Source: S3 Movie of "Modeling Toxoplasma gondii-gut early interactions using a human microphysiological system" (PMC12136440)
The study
The authors examine early infection by the cyst stage (bradyzoites) of the parasite Toxoplasma gondii, using orally infected mice, human cell monolayers and human intestinal microphysiological systems.

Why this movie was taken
It belongs to a comparison of human cell types as hosts for bradyzoites, made to choose cells for the intestinal devices. Here the host is a flat culture of human foreskin fibroblasts (HFF), which carry no fluorescent label. Bradyzoites of the type II strain ME49 expressing mCherry were isolated from mouse brain cysts, treated with pepsin for 30 min, and added to the cells. Companion movies use Caco-2 and HIEC-6 cells. A single field was imaged in an Incucyte live-cell incubator: grey is the transmitted-light view of the culture, orange-red is parasite mCherry. The printed clock runs from 0 to 6 d 18 h; the frame count suggests about 6 h per frame. Scale bar 200 µm; field 0.88 x 0.65 mm.

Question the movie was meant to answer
Does the amount and distribution of parasite signal change over days in the fibroblast culture, when and where, and does the appearance of the host cells change?

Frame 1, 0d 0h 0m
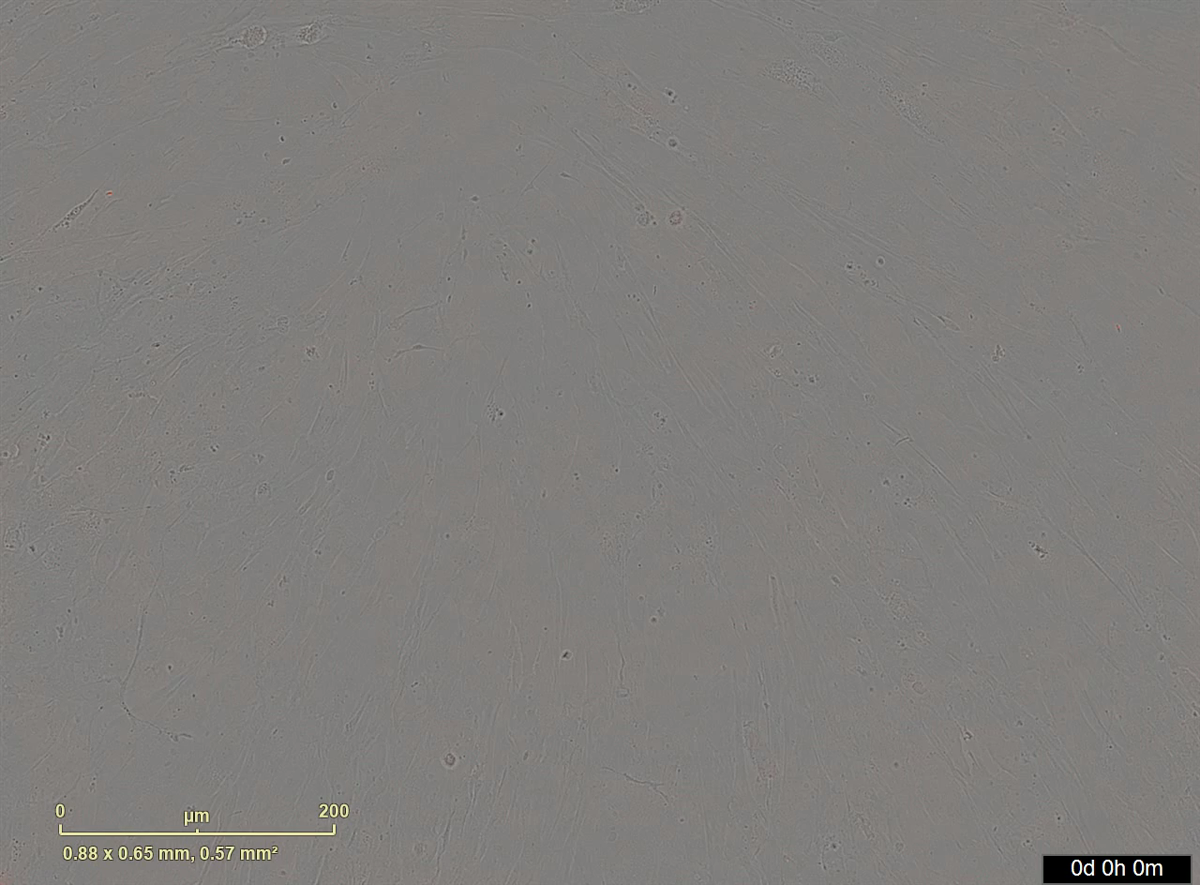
Human foreskin fibroblasts form the host layer here: flat, contact-inhibited cells that divide little once confluent and are widely used to grow *Toxoplasma*. The added ME49 bradyzoites are the slow-growing stage released from brain cysts, and the pepsin treatment mimics passage through the stomach. In other work, a bradyzoite glides onto a host cell, invades actively and settles in a parasitophorous vacuole. It may then convert to the fast-dividing tachyzoite, which multiplies by making two daughters inside each mother until the parasites lyse the cell and infect its neighbours. Type II strains can also revert to bradyzoites and encyst. The experiment asks whether fibroblasts support this expansion, which mCherry would report as growing, spreading foci, and whether the layer survives it.

At clock zero the fibroblasts are an intact, confluent sheet: long, thin cells lie parallel in sweeping bundles, without gaps, and only a few rounded cells sit among them. Parasites are barely detectable: one clear mCherry speck about 3 µm long, and perhaps a second, fainter one, lie among the cells, small enough to be single bradyzoites. The faint, patchy tint elsewhere is probably background. More parasites may be present but too dim or out of focus to detect. The scattered dark specks without mCherry could be unlabelled parasites, cell fragments or debris from the brain preparation.

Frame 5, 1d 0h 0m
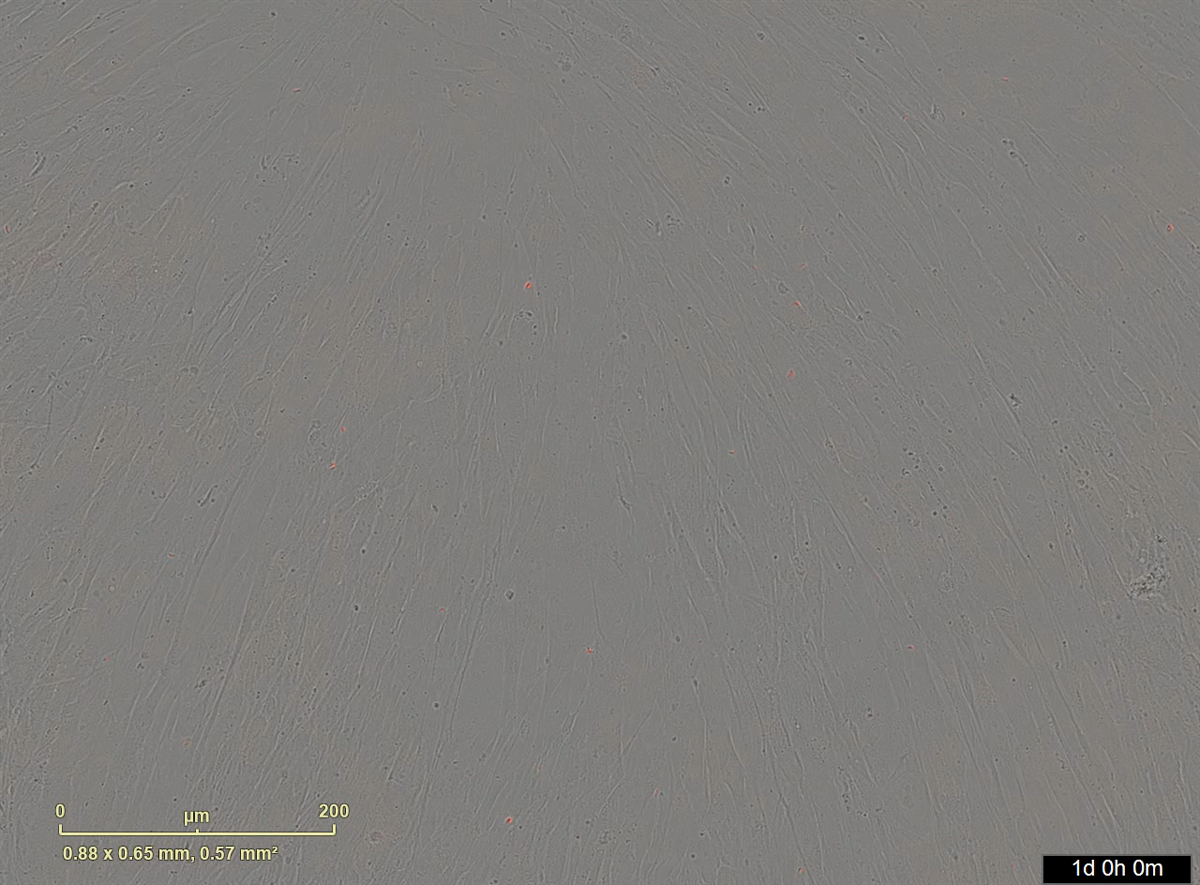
The parasites are now becoming detectable, but nothing yet shows that they are expanding. At 0 and 6 h only one or two faint, parasite-sized mCherry specks can be made out; about five are present by 12 h, and about a dozen small, separate foci are scattered across the sheet by 24 h. The largest are about 6 µm, the size of one parasite or a very small vacuole. Most do not keep the same position between 6 h frames, so some parasites may still be extracellular or moving, or their host cells may be shifting.

The foci could brighten because bradyzoites settle into the focal plane, enter cells and make more mCherry, or because a first division has begun. In other work, ME49 bradyzoites stay as single-parasite vacuoles for about 24 h in fibroblasts before fast division starts (PMC10653814), so little growth is expected yet.

The fibroblasts remain confluent and aligned, without gaps. Their crisper outlines may be partly better focus. The granular clump present since 6 h carries no distinct mCherry, so it is probably debris or a dead cell, rather than a site of parasite growth.

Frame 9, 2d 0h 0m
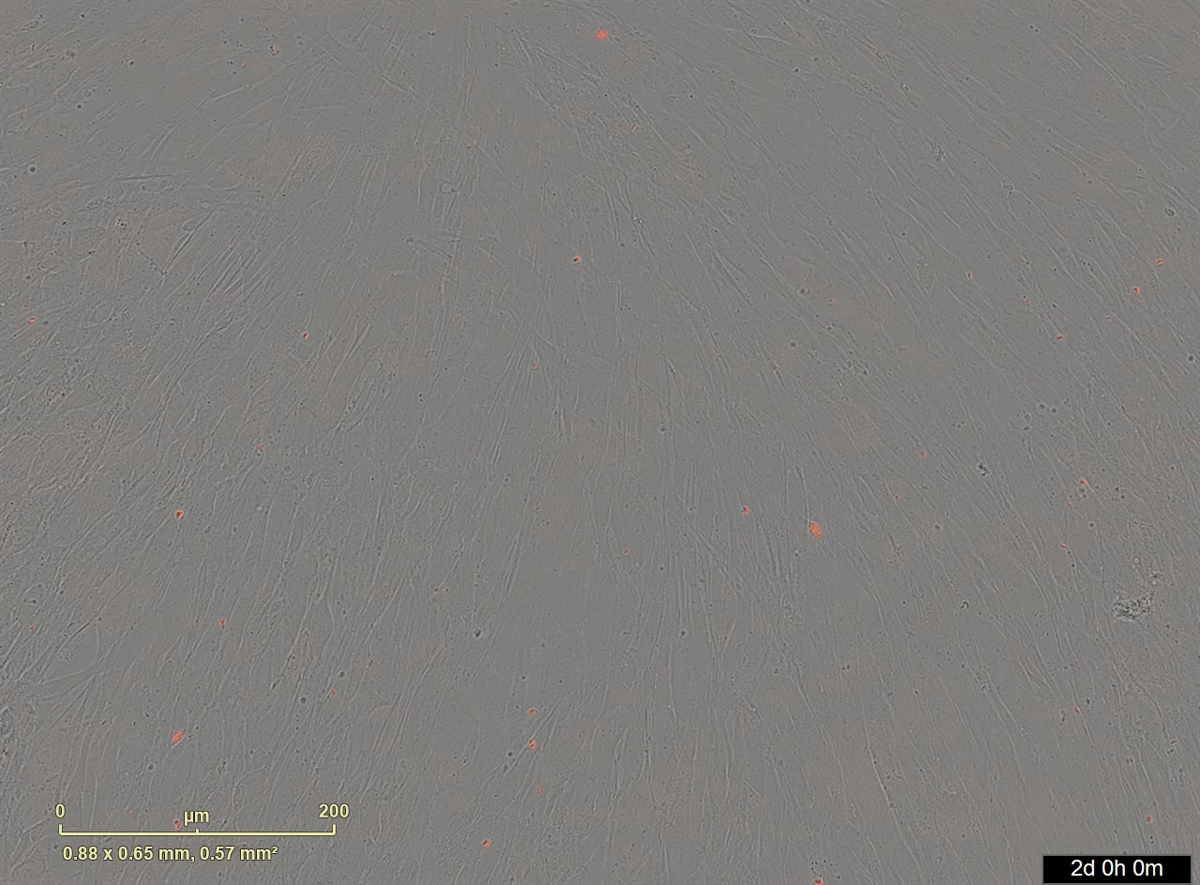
Some parasites have probably begun multiplying inside fibroblasts. The mCherry foci are brighter and more numerous than at one day, and they now fall into two classes. Most are still about the size of single parasites and remain hard to follow between frames. A few are larger, and the clearest persists from 1 d 18 h to 2 d, moving only about as far as nearby debris. It fills from a granular patch into a compact oval roughly 10 to 13 µm long, as expected of a vacuole packed with dividing parasites. Clumped parasites or higher mCherry expression could look similar, and the marker does not show whether conversion to tachyzoites has occurred.

The new small foci need not be offspring: late settling or brightening of the original parasites could explain them, and no burst vacuole is visible.

The host sheet stays confluent and aligned. At 1 d 18 h one smooth cell has drawn up on thin attached processes, and elsewhere a similar smooth cell touches a granular, shrunken one trailing beads of debris; all three are gone by 2 d. The smooth cells may be dividing or loosely attached, while the granular one is probably dying. None carries distinct mCherry, so infection is not the evident cause.

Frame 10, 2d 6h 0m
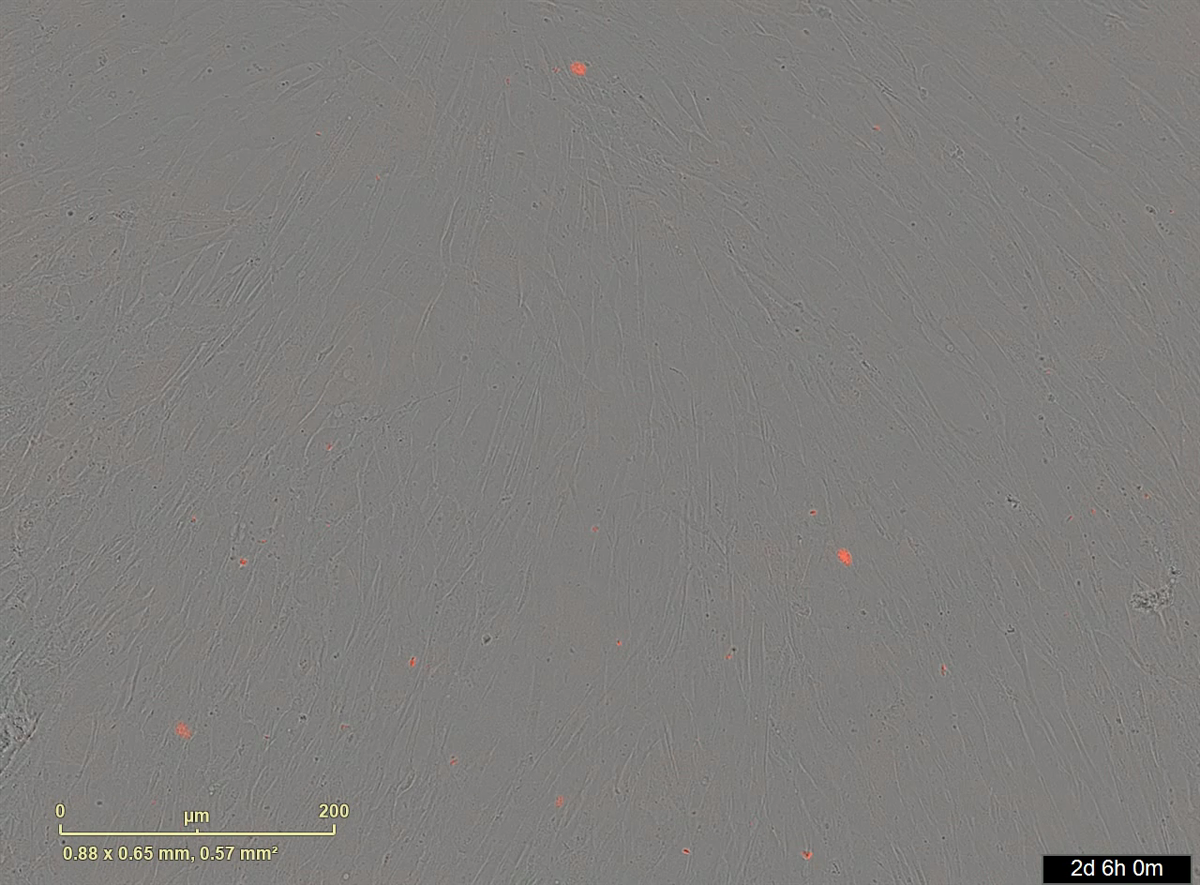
Parasite growth is now concentrated in a few host cells. Three vacuole-like mCherry foci enlarge over these 6 h: the compact oval reaches about 15 µm, while the upper focus and the lower-left one become fuller, at roughly 10 to 12 µm. Each can plausibly be matched to its earlier position, allowing for an uneven shift of nearby debris and cells. The oval has a granular interior, as expected of packed parasites. Steady enlargement at separate sites makes intracellular division more likely than chance clumping. Each focus gains 60 to 90% in area and its mCherry signal roughly doubles, which fits about one division. In other work, recrudescing ME49 bradyzoites divide about every 6 h in fibroblasts after the first day (PMC10653814), so the pace suits conversion to fast growth, but it does not identify the stage.

The single-parasite-sized foci do not clearly increase; several toward the right are no longer distinct and others appear elsewhere. They may be extracellular, moving or failing to establish infection.

The fibroblasts remain confluent and aligned, even around the enlarging foci, with no sign of lysis or local spread.

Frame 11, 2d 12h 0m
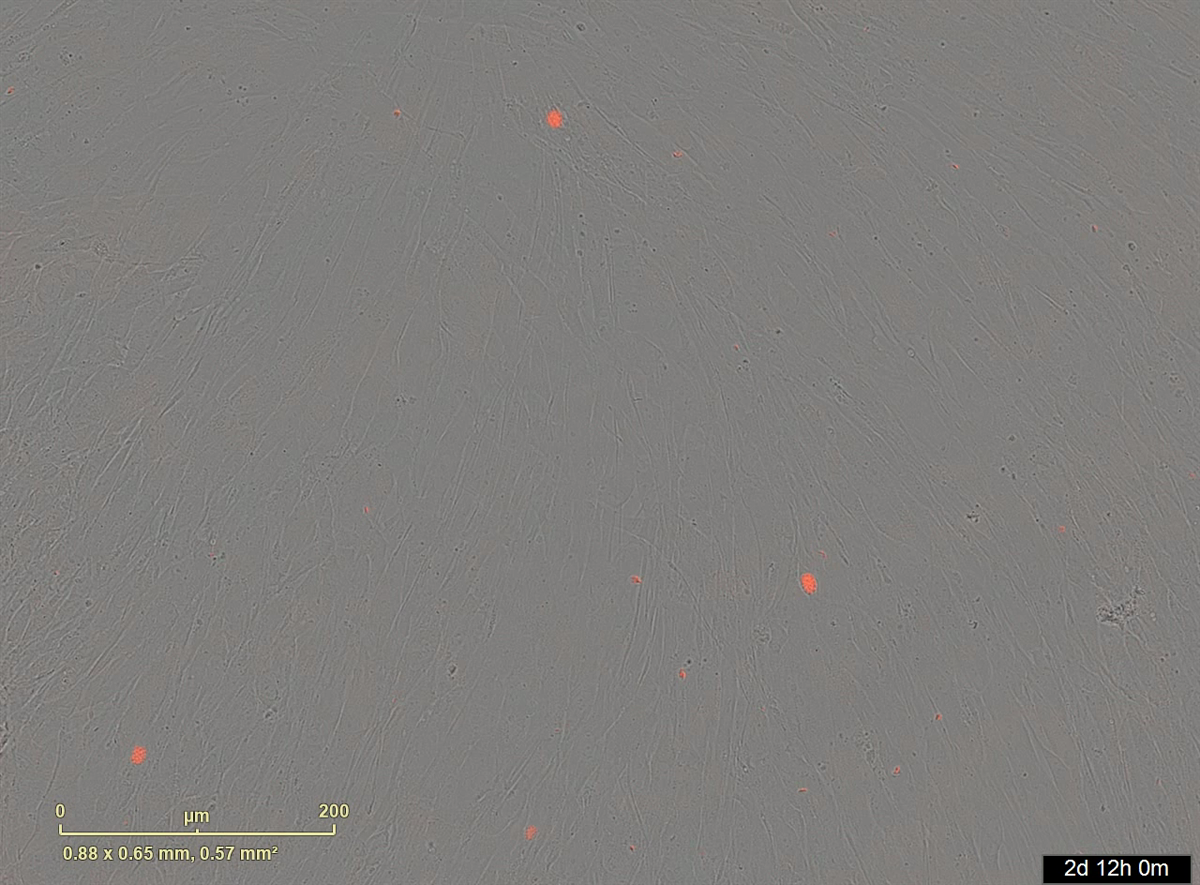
Parasites keep multiplying inside the same few fibroblasts rather than spreading to neighbours. The oval vacuole fills out to about 12 by 16 µm and now looks packed with bright granules, probably individual parasites or small groups. The upper and lower-left vacuoles also become fuller, at roughly 12 to 14 µm. The gain is modest, consistent with one division or less.

A fourth site is probably emerging: the weaker focus near the lower edge, already present at 2 d 6 h, is now a granular patch of about 9 µm. It moves with the oval and nearby host features, so it is probably intracellular and lagging, perhaps through later invasion or slower conversion.

Among the small foci, one stays beside the same dark specks and brightens slightly. Most others cannot be matched even after allowing for the shared shift, so they may be motile or extracellular.

The fibroblast sheet stays confluent, with no burst vacuole or satellite cluster, so each infected cell still contains its parasites.

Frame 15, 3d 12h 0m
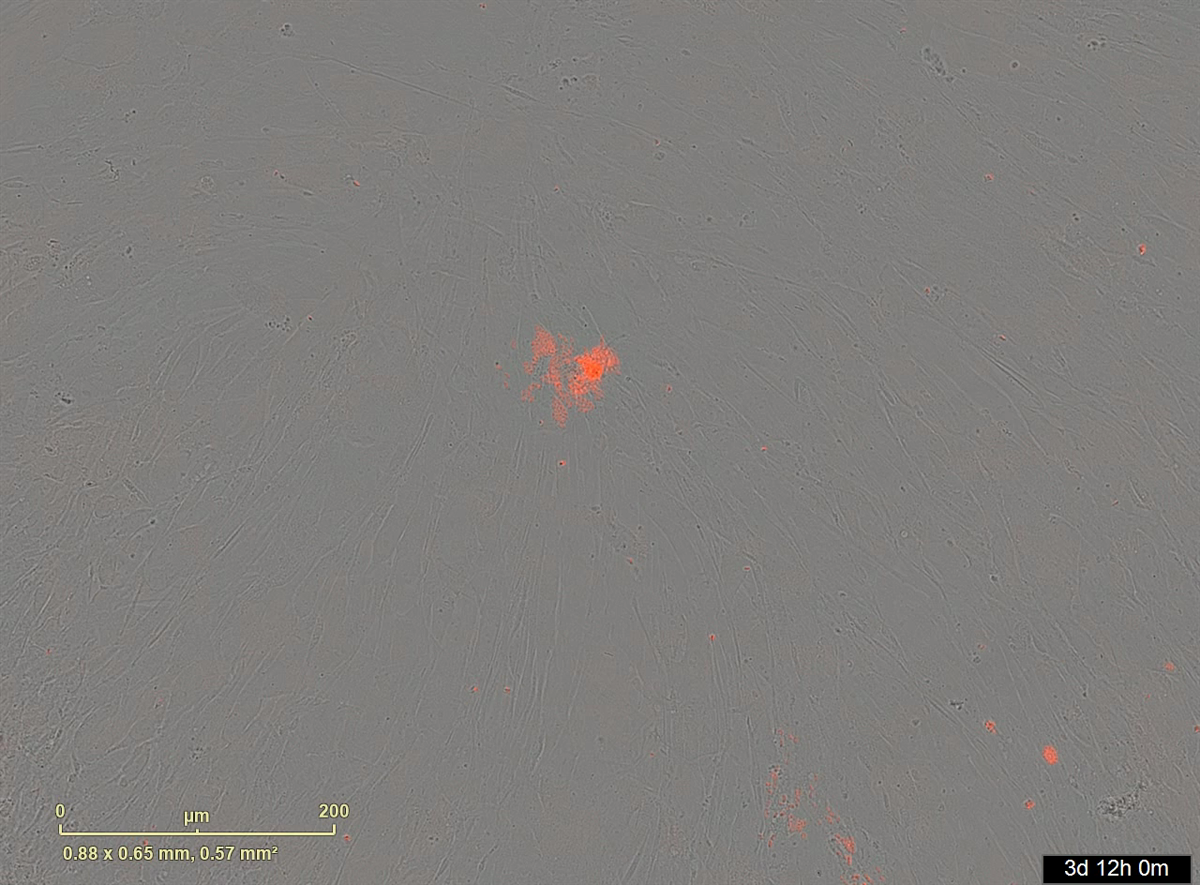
The first infected fibroblasts release their parasites, completing the first lytic cycles seen here. After 3 d the oval vacuole, which had grown to nearly 20 µm, gives way by 3 d 6 h to a streak and scattered grains elongated along the fibroblasts. The upper vacuole swells to about 24 µm and then, by 3 d 12 h, breaks into a roughly 70 µm patch of parasite-sized grains around a dense core. Slow growth followed by dispersal within one 6 h interval fits egress. In other work, secreted perforin and renewed motility drive this exit. Such lytic growth suggests conversion to tachyzoites, though mCherry cannot confirm stage.

The sheet shifts strongly within the field, so the still-enlarging lower-left vacuole probably left view rather than bursting. A small focus near the debris clump has become a vacuole of about 13 µm; it predates both bursts, so it is a late starter, not offspring. Neighbouring fibroblasts remain aligned without obvious gaps, and reinvasion is not yet demonstrable.

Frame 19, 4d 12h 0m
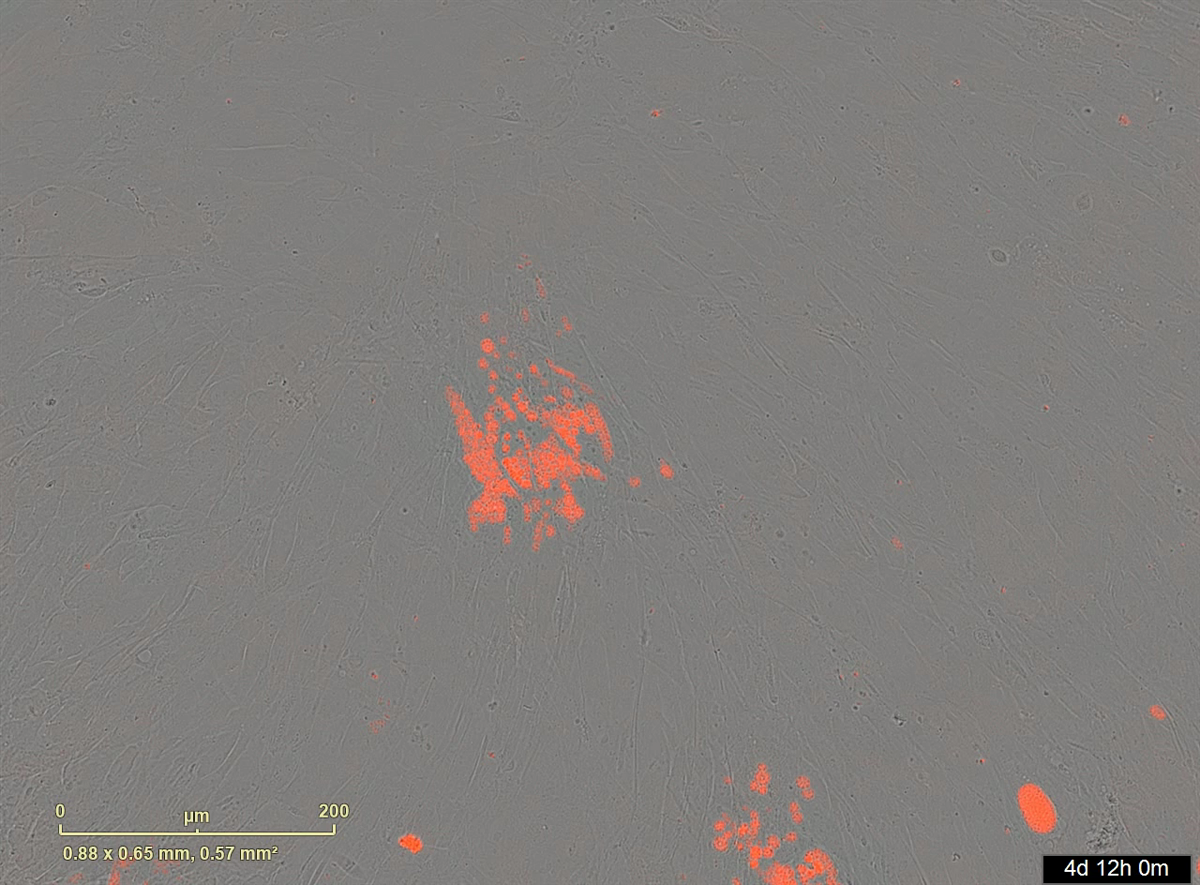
Released parasites have reinvaded nearby fibroblasts and are multiplying there, so infection now spreads locally. At the upper burst site, the dense core disperses by 3 d 18 h. From 4 d the scattered grains give way to groups, which fill by 4 d 12 h into many granular clusters and spindle-shaped masses across about 120 by 160 µm, with a few small foci beyond. These masses follow the fibroblasts' long axes, as expected of vacuoles filling whole cells. The lower burst site similarly changes from single grains to discrete clusters. Reinvasion followed by division explains this better than drifting free parasites, and the compact spread suggests most enter close neighbours.

The late-starting vacuole near the debris clump grows from about 13 to nearly 40 µm long without bursting, so infections remain unsynchronised. A bright round body beside the upper site at 3 d 18 h is gone by 4 d; it may have been a detaching infected cell. A second bright body, about 20 µm long, sits alone near the lower edge at 4 d 12 h with nothing there 6 h before. It is too large to have grown in place so fast, so it is probably a drifting clump or detached infected cell, which could carry parasites farther. The sheet elsewhere stays confluent. Within the foci cell outlines are disturbed, but no clear bare plaque has opened.

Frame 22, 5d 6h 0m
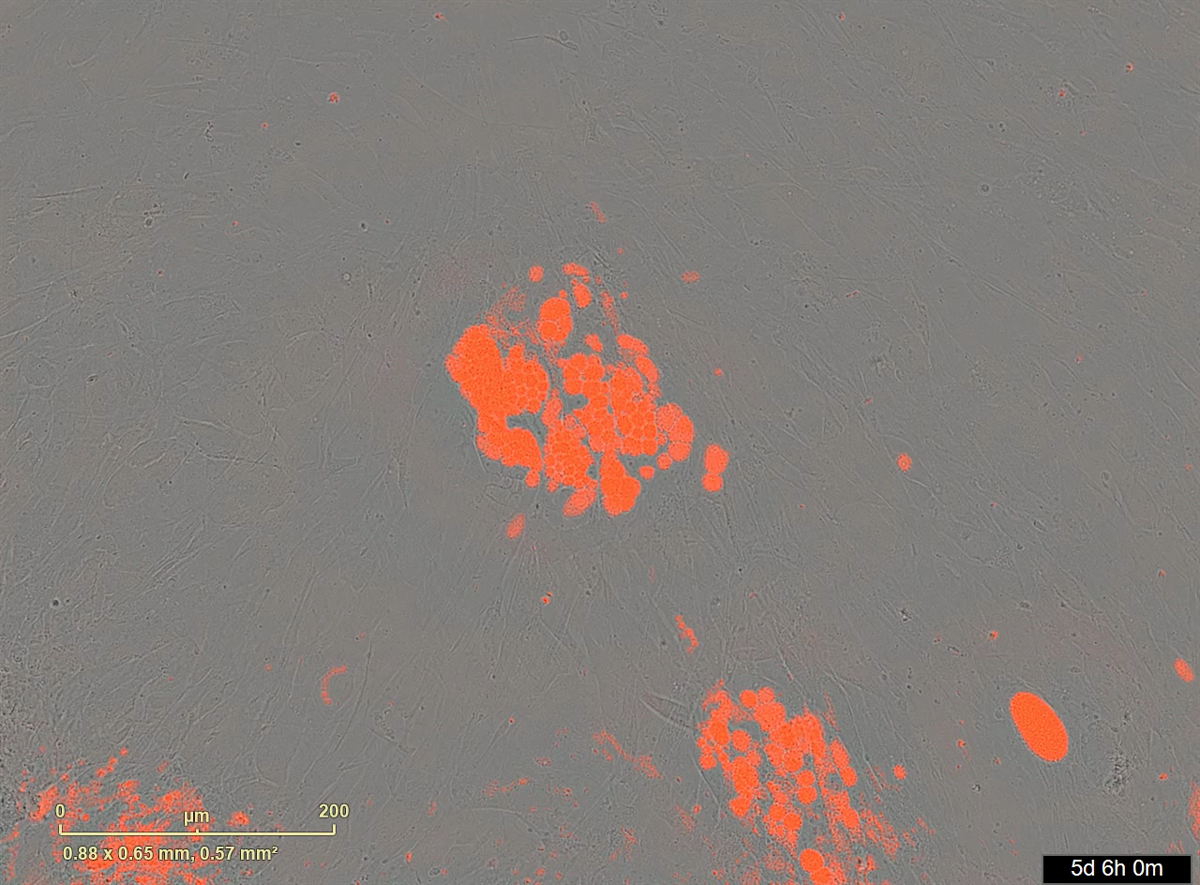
Second-generation parasites now fill the reinfected fibroblasts. At the upper site, the granular clusters of 4 d 12 h swell stepwise through 5 d into a mosaic of rounded, tightly packed vacuoles, many about 10 to 20 µm across and pressed together within shared host cells. The focus reaches roughly 205 by 185 µm, mainly by filling out, so division inside cells probably contributes more than new invasion. The lower site matures similarly, but fine grains along its flank and streaks along nearby fibroblasts suggest renewed local release or recent invasion.

Some infections start well ahead of these sites. About 150 µm beyond the upper focus, one isolated vacuole grows from a few parasites to a 13 µm rosette by 5 d 6 h. The radial arrangement indicates repeated division from one founder, though whether it is a released parasite or a late original bradyzoite is unclear.

The late-starting vacuole grows to nearly 60 µm long and is still intact, having outgrown those that burst at about 20 to 27 µm, so size alone does not trigger egress.

The lower-left patch, only a few grains and clusters at the field edge at 4 d 12 h, is dense by 5 d 6 h, partly because the sheet shifts about 50 µm upward. It lies near where the lower-left vacuole left view, so it probably descends from it. Host texture is rough beside it, possibly damaged cells, while most fibroblasts elsewhere stay aligned and confluent, without a clear bare plaque.

